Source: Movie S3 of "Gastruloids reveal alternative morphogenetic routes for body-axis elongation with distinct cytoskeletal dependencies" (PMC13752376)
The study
The authors grow gastruloids, aggregates of mouse embryonic stem cells used as a model of posterior body-axis formation, either free-floating or attached to coated glass, and test how the substrate and the actin cytoskeleton affect their shape and cell movements.

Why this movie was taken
It shows one live gastruloid plated on laminin, filmed from day 4 to day 5 of culture in 50 µM CK666. CK666 inhibits the Arp2/3 complex, which nucleates the branched actin networks needed for lamellipodia. The cells are the GPI-GFP line: GFP marks the plasma membrane of every cell (shown in grey; single channel). Confocal time-lapse, one frame every 5 min; the printed clock runs from 5 to 840 min. Left panel: the whole gastruloid and its surroundings, scale bar 500 µm (the bar under the clock). Right panel: enlargement of the yellow box. Straight-edged brightness steps look like image-tile seams. The untreated counterpart is a separate movie and is not shown here.

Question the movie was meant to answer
With Arp2/3 inhibited, how do the outline of the gastruloid and the shape and movement of its cells, in the main body and around it, change over time on laminin?

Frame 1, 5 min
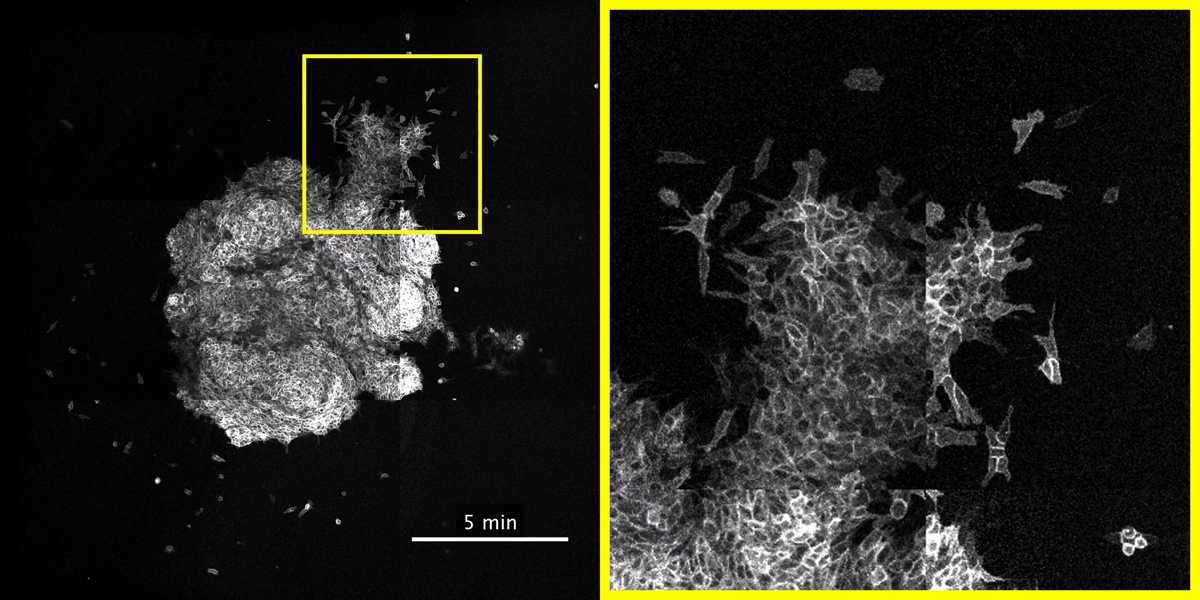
The gastruloid is a ball of mouse stem cells that has settled on laminin and become a mass of tissue gripping the glass, ringed by migrating cells. GPI-GFP coats every plasma membrane, so it shows cell shape but not actin or cell fate. Cells in the body hold together through adhesions, while edge cells bind laminin, probably through integrins, and can pull outward. In many crawling cells Arp2/3 builds the branched actin that pushes out broad lamellipodia. CK666 blocks this but leaves formin-built linear actin bundles and myosin contraction available, so the movie tests whether spreading and migration can continue on those.

At the start the body is nearly 1 mm across, already lobed and furrowed, with small, tightly packed cells. From one flank a tongue of looser tissue reaches out, and its edge cells extend narrow, blunt or forked arms instead of a continuous fan-shaped front, as expected with little branched actin. Beyond it lie single spindle-shaped or branched cells and a few small groups still joined by bright shared membranes. Cells have therefore already left the mass, but one frame cannot show whether they did so before or after the drug, or whether they still move. The abrupt brightness change across the tongue is a tile seam.

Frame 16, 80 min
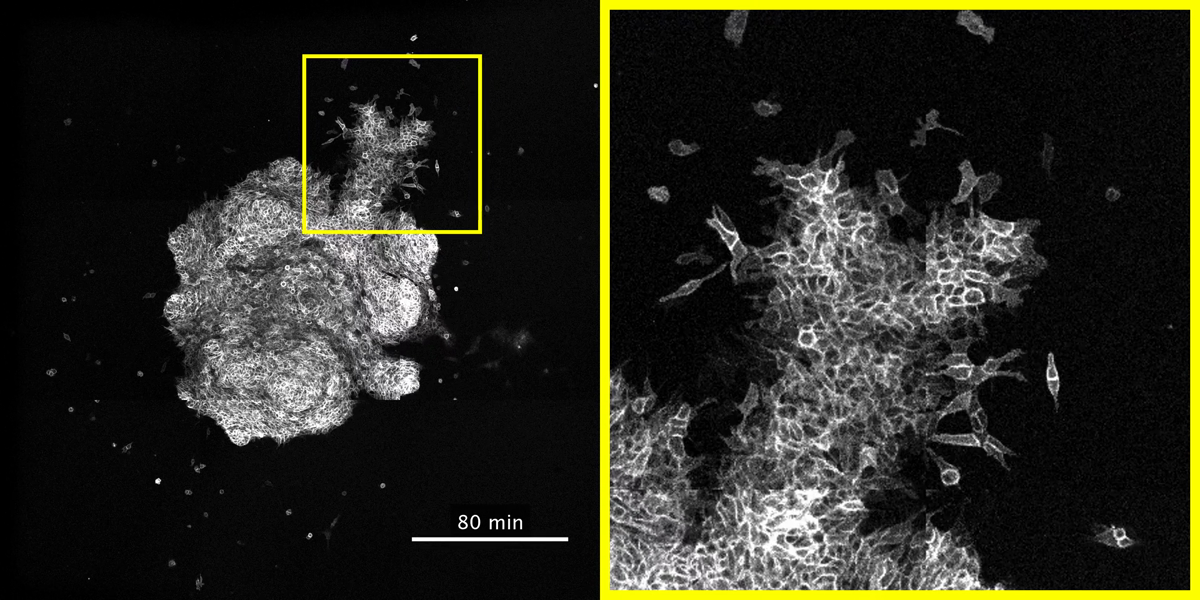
With Arp2/3 inhibited, the scattered cells still crawl fast, while the tongue creeps outward and the body barely changes its outline. One lone cell beyond the tongue moves steadily away, covering more than 100 µm in 75 min, or nearly 2 µm/min, which settles the earlier doubt about whether escaped cells still move. Formin-built actin, myosin contraction or blebbing could drive this, as could residual Arp2/3 activity; the membrane marker cannot separate them. In mouse fibroblasts, losing Arp3 also leaves random migration speed nearly intact (PMC7882613).

Lone cells switch between elongated and compact shapes, and a star-shaped group beside the tongue pulls in its long arm but stays joined by bright shared membrane. Edge cells extend and retract arms. Behind them, cells in the stalk drift outward together at about 0.2-0.3 µm/min and the front gains roughly 15 µm, so the joined tissue moves several times more slowly than free cells, probably because its cells hold one another. Some edge cells spread broader, faint margins, so their protrusions are not all narrow.

A few cells round up into bright rings, probably entering mitosis, though detachment or death is possible. The tongue's clearer cell outlines may partly reflect focus.

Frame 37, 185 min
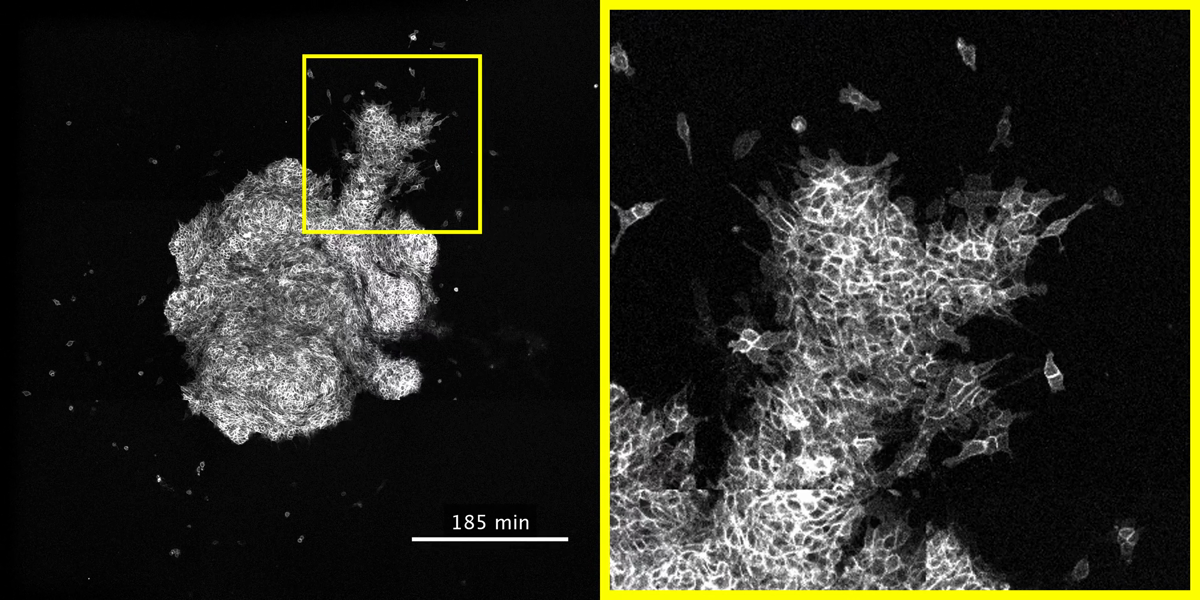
With Arp2/3 inhibited, the tongue is fed from behind faster than its tip moves: cells in the stalk stream outward at about 0.3-0.4 µm/min, while the front gains only 10-20 µm in 105 min. Cells therefore probably pile into the head, which helps explain why the tongue looks denser, though focus may contribute. Edge cells keep pushing out and withdrawing spikes and blunt lobes, and the body nearly keeps its outline. Cells on the tongue's outer flank gather from separate, branched shapes into compact clusters with long shared membranes, probably because adhesion and myosin tension outcompete their grip on laminin.

Single cells continue to travel and change shape, whereas a spindle-shaped pair beside the tongue stays almost in place, perhaps because its two ends pull against each other.

Rounding has more than one likely cause. The former star-shaped group shortens, shows a bright ring at 145-155 min and two small adjoining rings by about 160-175 min, then sits as a small cluster against the tongue. This is consistent with division, although the group already held several cells and no furrow is clearly seen. A small bright cell off the tongue's tip stays round and still for about 70 min, which fits detachment or death better than mitosis.

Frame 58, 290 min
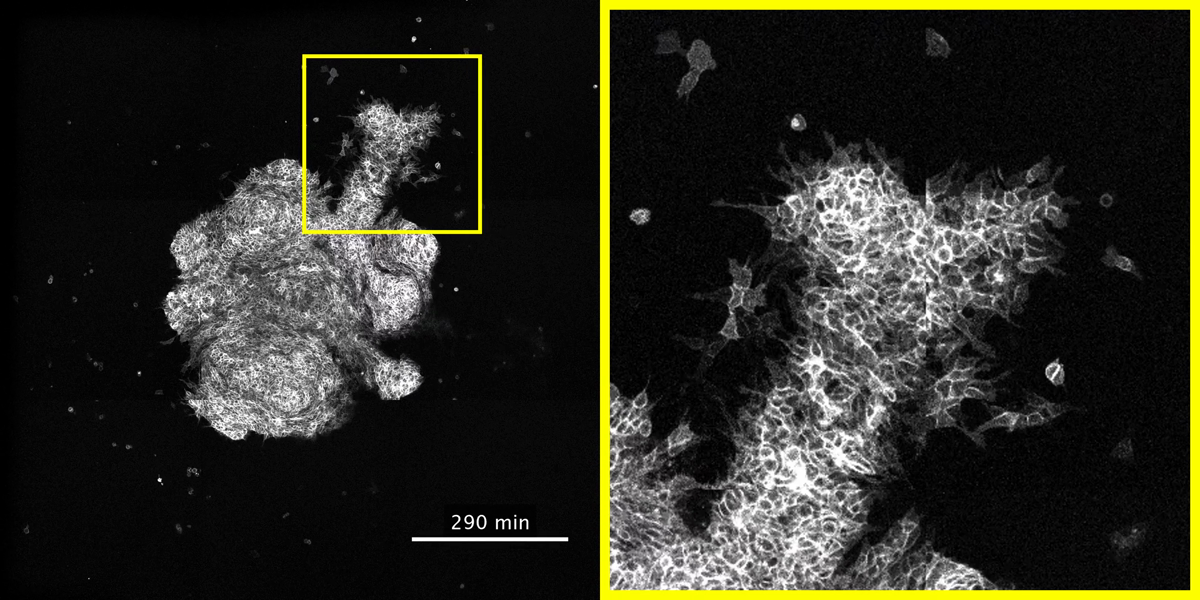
With Arp2/3 inhibited, the gastruloid draws in at its sides while its tongue keeps streaming outward. The body's lobes round up and the furrows between them sharpen, most clearly around the lobe farthest from the tongue, and the area the body covers is now about 7% below its starting value. Cell-cell adhesion and myosin-driven surface tension would produce this, and need no branched actin, although tissue leaving the focal plane could exaggerate the furrows. Dark gaps widen on both sides of the tongue's neck as neighbouring tissue pulls back, and the stalk slims. Cells within the stalk still move outward at about 0.3-0.4 µm/min, so narrowing and lengthening go together. The tip, bristling with narrow spikes, gains only 10-20 µm.

Attachment at the margin is reversible. The cluster that had contracted against the tongue stretches out again from about 205 min and shifts 40-50 µm along the flank as a branched group joined by shared membranes. The stationary pair on the opposite side rounds up without separating.

Lone cells keep moving through the area beyond the tip, some flat and broad. The small round cell there persists, further weakening mitosis, and a formerly forked cell rounds by about 235 min and stays round, possibly detaching or dying.

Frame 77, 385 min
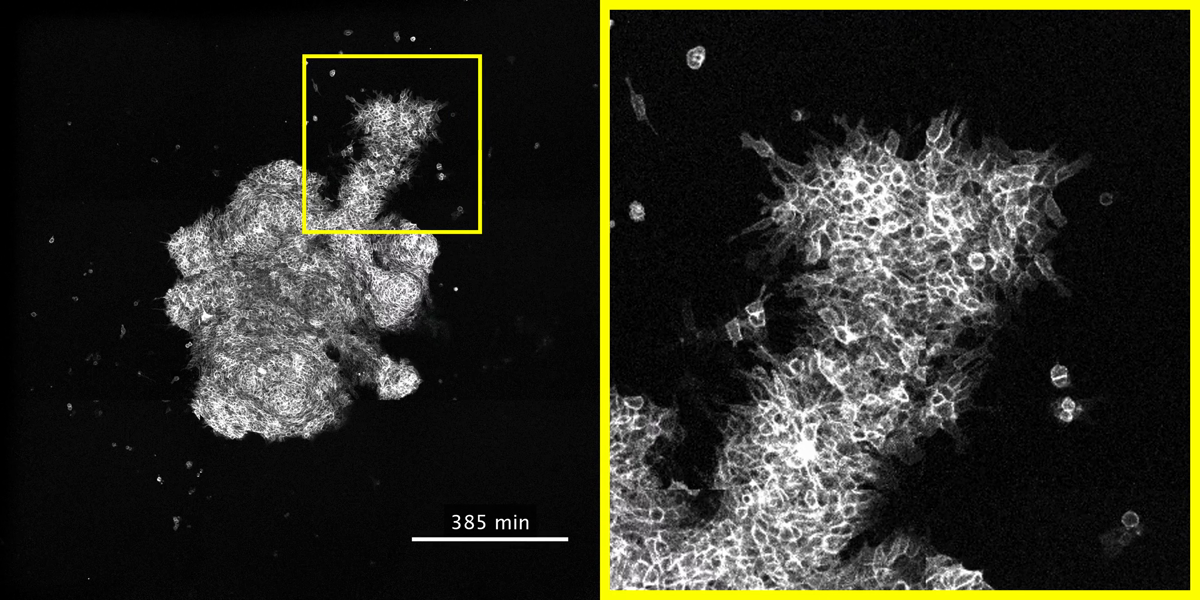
With Arp2/3 inhibited, the tongue makes a clear advance even as its sides keep withdrawing and tearing. The notch in the tip fills, and the whole front moves out by about 40 µm in 95 min, still covered in spikes. Cells behind it stream outward at 0.2-0.3 µm/min along the length of the tongue, so the front now travels with the tissue instead of lagging behind it. Tissue supply from the stalk, edge traction and cell rearrangement could each contribute.

On the outer flank, a protruding chain of cells thins and breaks between about 320 and 335 min. The outer cells contract into a small cluster that slips away to rest beside the rounded pair, while the inner cells fold back against the tongue. Contractile tension probably exceeded the strength of a few cell-cell contacts. The branched group on the opposite flank draws in its arms and becomes compact by 370 min. Gaps beside the neck keep opening, and a dark hole appears between the body and its small outlying lobe.

The rounded pair keeps its shared membrane for the whole interval, arguing against a normal dividing cell. Bright rings inside the tongue are briefer and change place, so some are probably mitoses. Beyond the tip, one cell stays spindle-shaped while another rounds by 385 min.

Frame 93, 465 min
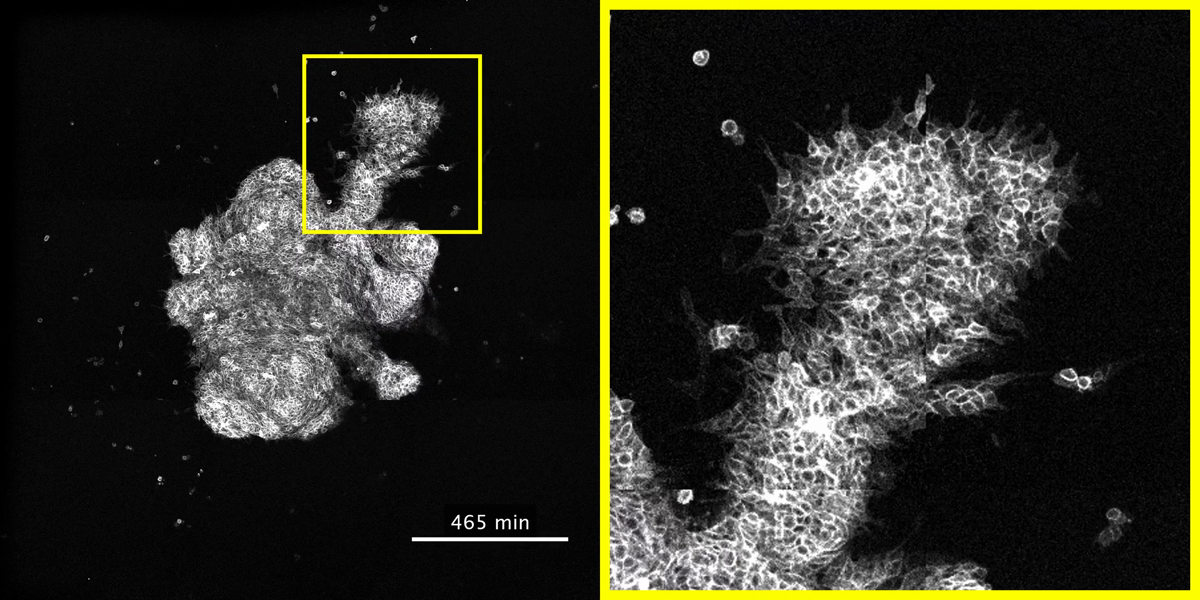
With Arp2/3 inhibited, surface tension and local traction now shape the tongue together: its head rounds into a dome, while one outer flank splits. The blunt, cornered front becomes convex and gains only about 10 µm, as expected if cell-cell adhesion and myosin contraction minimise exposed edge, although the rim still bears spikes. Stalk cells keep streaming outward at about 0.2-0.4 µm/min, faster than the front, so the head grows mainly by filling up. Within the stalk, cells converge around a bright spot that travels outward with them, possibly a rosette or a pile of cells. From about 425 min a cleft deepens on the outer flank, leaving a file of elongated cells still joined to the tongue and drawn into a point by 465 min. Those cells probably pull outward on laminin while their neighbours contract; the cleft extends beyond the tile seam, so it is not just a stitching error.

The rounded pair and its neighbouring cluster align, then form a short chain with a long thin arm. This re-spreading shows that their rounding was reversible, not death. On the opposite flank, the branched group stretches out again by 400 min, then recompacts by 440–450 min. Beyond the tip, the spindle-shaped cell repeatedly shortens and lengthens, and probably rounds up by 450 min.

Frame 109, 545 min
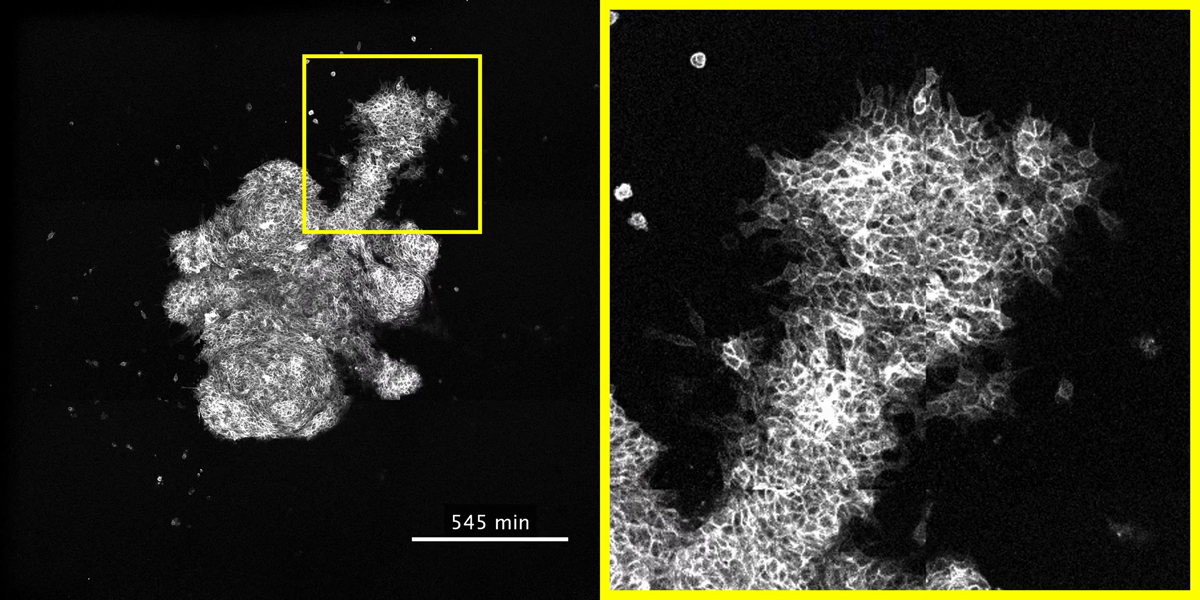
With Arp2/3 inhibited, the tongue advances again, and its smooth dome breaks up as it goes. The broad front gains about 20 µm in 80 min, with stalk cells following at 0.2-0.3 µm/min. Both shoulders of the head stretch farther, the outer one by about 40 µm, and from about 520 min a notch opens in the front. Cells gripping laminin at the shoulders probably pull harder there than surface tension can hold, using narrow or blunt protrusions. The body's outline stays nearly fixed.

The pointed file on the outer flank loses its point by 480 min and gathers into a compact, rosette-like cluster, so its outward pull was not sustained. Beside it, the short chain breaks: a faint, flat cell moves away, while the remaining pair contracts and fades, probably loosening from the glass or leaving focus.

Division continues in the drug. At the head's outer edge, a cell rounds into a bright ellipse by 485 min, lengthens at 500 min and is two small adjoining cells at 505 min, which then settle back against the tissue. The authors' marked copy of this same tongue records about a dozen further divisions over the interval, mostly inside the stalk and head.

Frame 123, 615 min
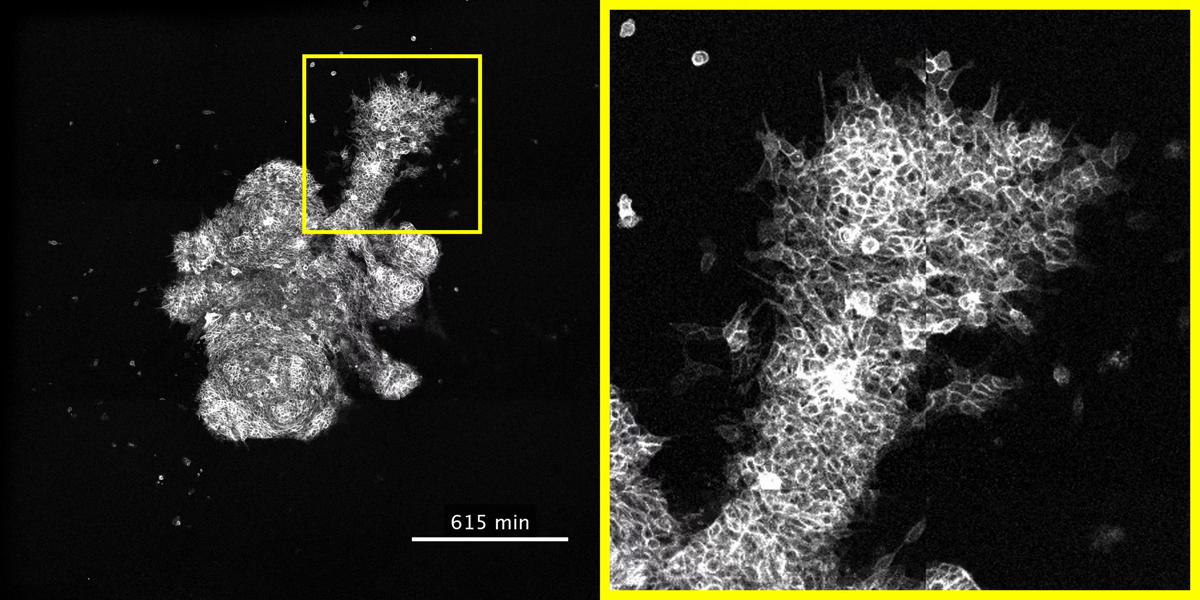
With Arp2/3 inhibited, the tongue's margin cycles between local pulling and recoil, while cells deeper in keep streaming outward. The broad front gains less than 10 µm, yet stalk cells move at 0.2-0.4 µm/min, so the head takes them up and grows. At the inner shoulder, a few cells stretch into a narrow peninsula by 570–580 min, with a bay between them and the head. They then shorten and broaden, and the bay shrinks. At the outer shoulder, a cell stretches outward by 590 min and lies alone beyond the edge by 615 min, probably having torn its last contacts.

On the outer flank, the rosette-like cluster draws out again into a pointed file by 580 min, so its earlier compaction was reversible. The head's neighbouring edge bears long, parallel spikes at 570–580 min, then pulls back, reopening the cleft between them. This pattern fits formin-built protrusions that grip laminin until myosin tension and cell-cell adhesion win, although the membrane marker cannot confirm it. The branched group opposite repeats the cycle, extending arms, compacting by 605 min and re-extending by 615 min.

The body's outer outline barely changes, but by 615 min a dim middle zone separates its two large lobes. One isolated round cell stays put throughout, arguing against mitosis.

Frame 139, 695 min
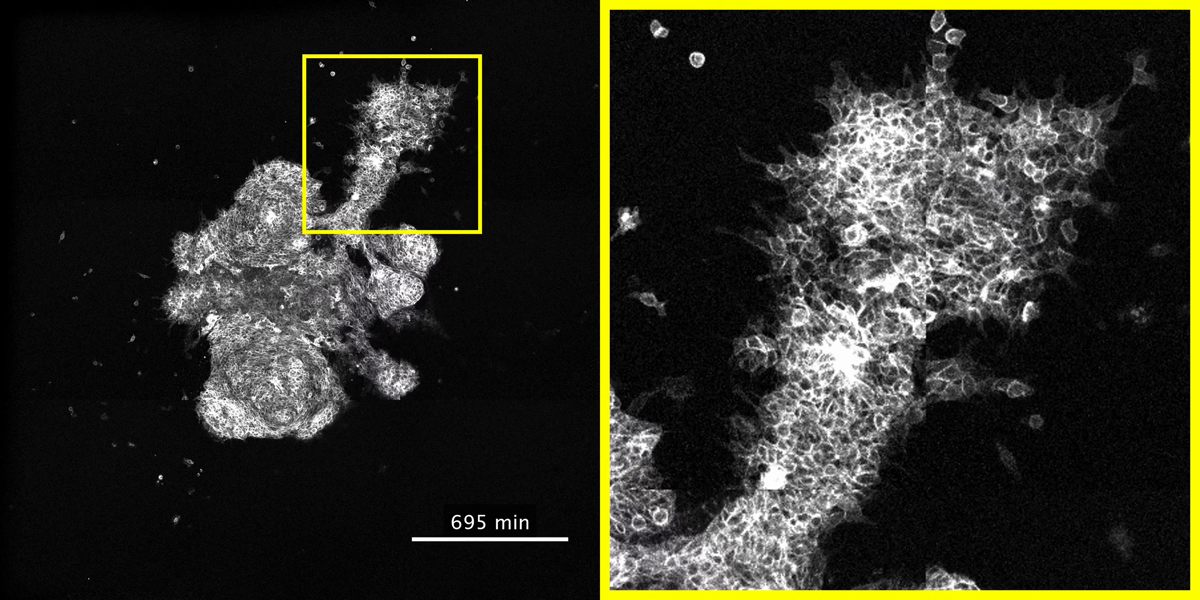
With Arp2/3 inhibited, the tongue gains ground both as a broad front and as thin strands of cells. The front moves out by about 15 µm, with stalk cells following at roughly 0.2 µm/min. Ahead of it, a small tip group, already raised at 615 min, sends out a spike by 630 min and becomes a nearly single-file chain, moving its end about 40 µm by 695 min. At the outer shoulder, an elongated cell draws farther out and ends up joined to the edge only by thin processes. Leading cells are probably pulling on laminin while adhesion tows followers along.

The sides behave differently. A lone round cell below the head crawls to the tip of the pointed file and docks there at 650–655 min, then stays as its rounded end cell, so an escaped cell can rejoin the tissue. The file behind it narrows without lengthening. The branched group opposite loses a faint, flat cell and compacts against the tongue.

In the body, the outer outline barely changes, but the lobes separate from within: the dim middle zone becomes sharply bordered by bright membrane lines along the lobe edges. These may be folded or stacked lobe margins, or exposed cell surfaces.

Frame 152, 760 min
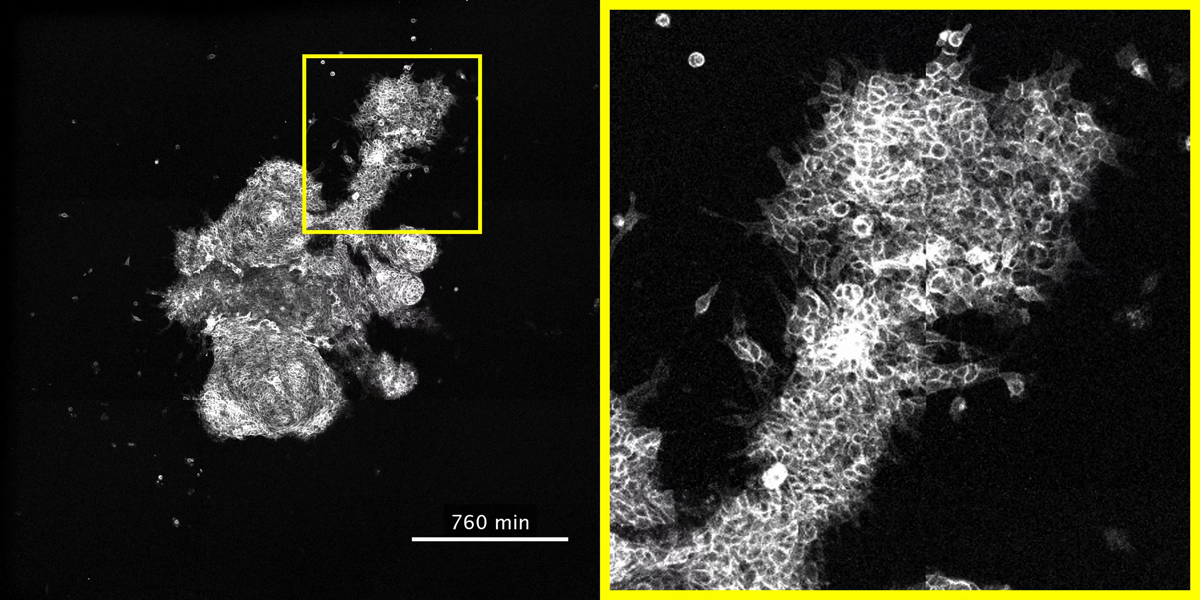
With Arp2/3 inhibited, the broad front of the tongue catches up with its leading strand. The front gains about 25 µm in 65 min, and cells move outward at roughly 0.3 µm/min in the head but only 0.1 µm/min at the base of the stalk, so the tissue is being stretched along its length. The single-file chain at the tip holds its reach until about 750 min, then its end cell shortens and draws back, while its base stays broad. At the outer shoulder, the stretched cell keeps its thin link until about 750 min, but by 760 min it is compact and separate. Myosin tension probably broke that contact.

The tongue narrows between head and stalk as it lengthens. Its inner flank retreats by roughly 40 µm, leaving long parallel spikes that could be retraction fibres still stuck to laminin. The branched group there stays put as the edge withdraws, so it becomes a separate cluster. Nearby, a cell crawls toward the tongue at about 2 µm/min from 740 min, lengthening into a spindle, so fast single-cell crawling persists.

The pointed file persists, now with extra thin extensions in its cleft. Lobes beside the tongue's base look rounder and more separate, and the main body stays divided by its dim middle zone.

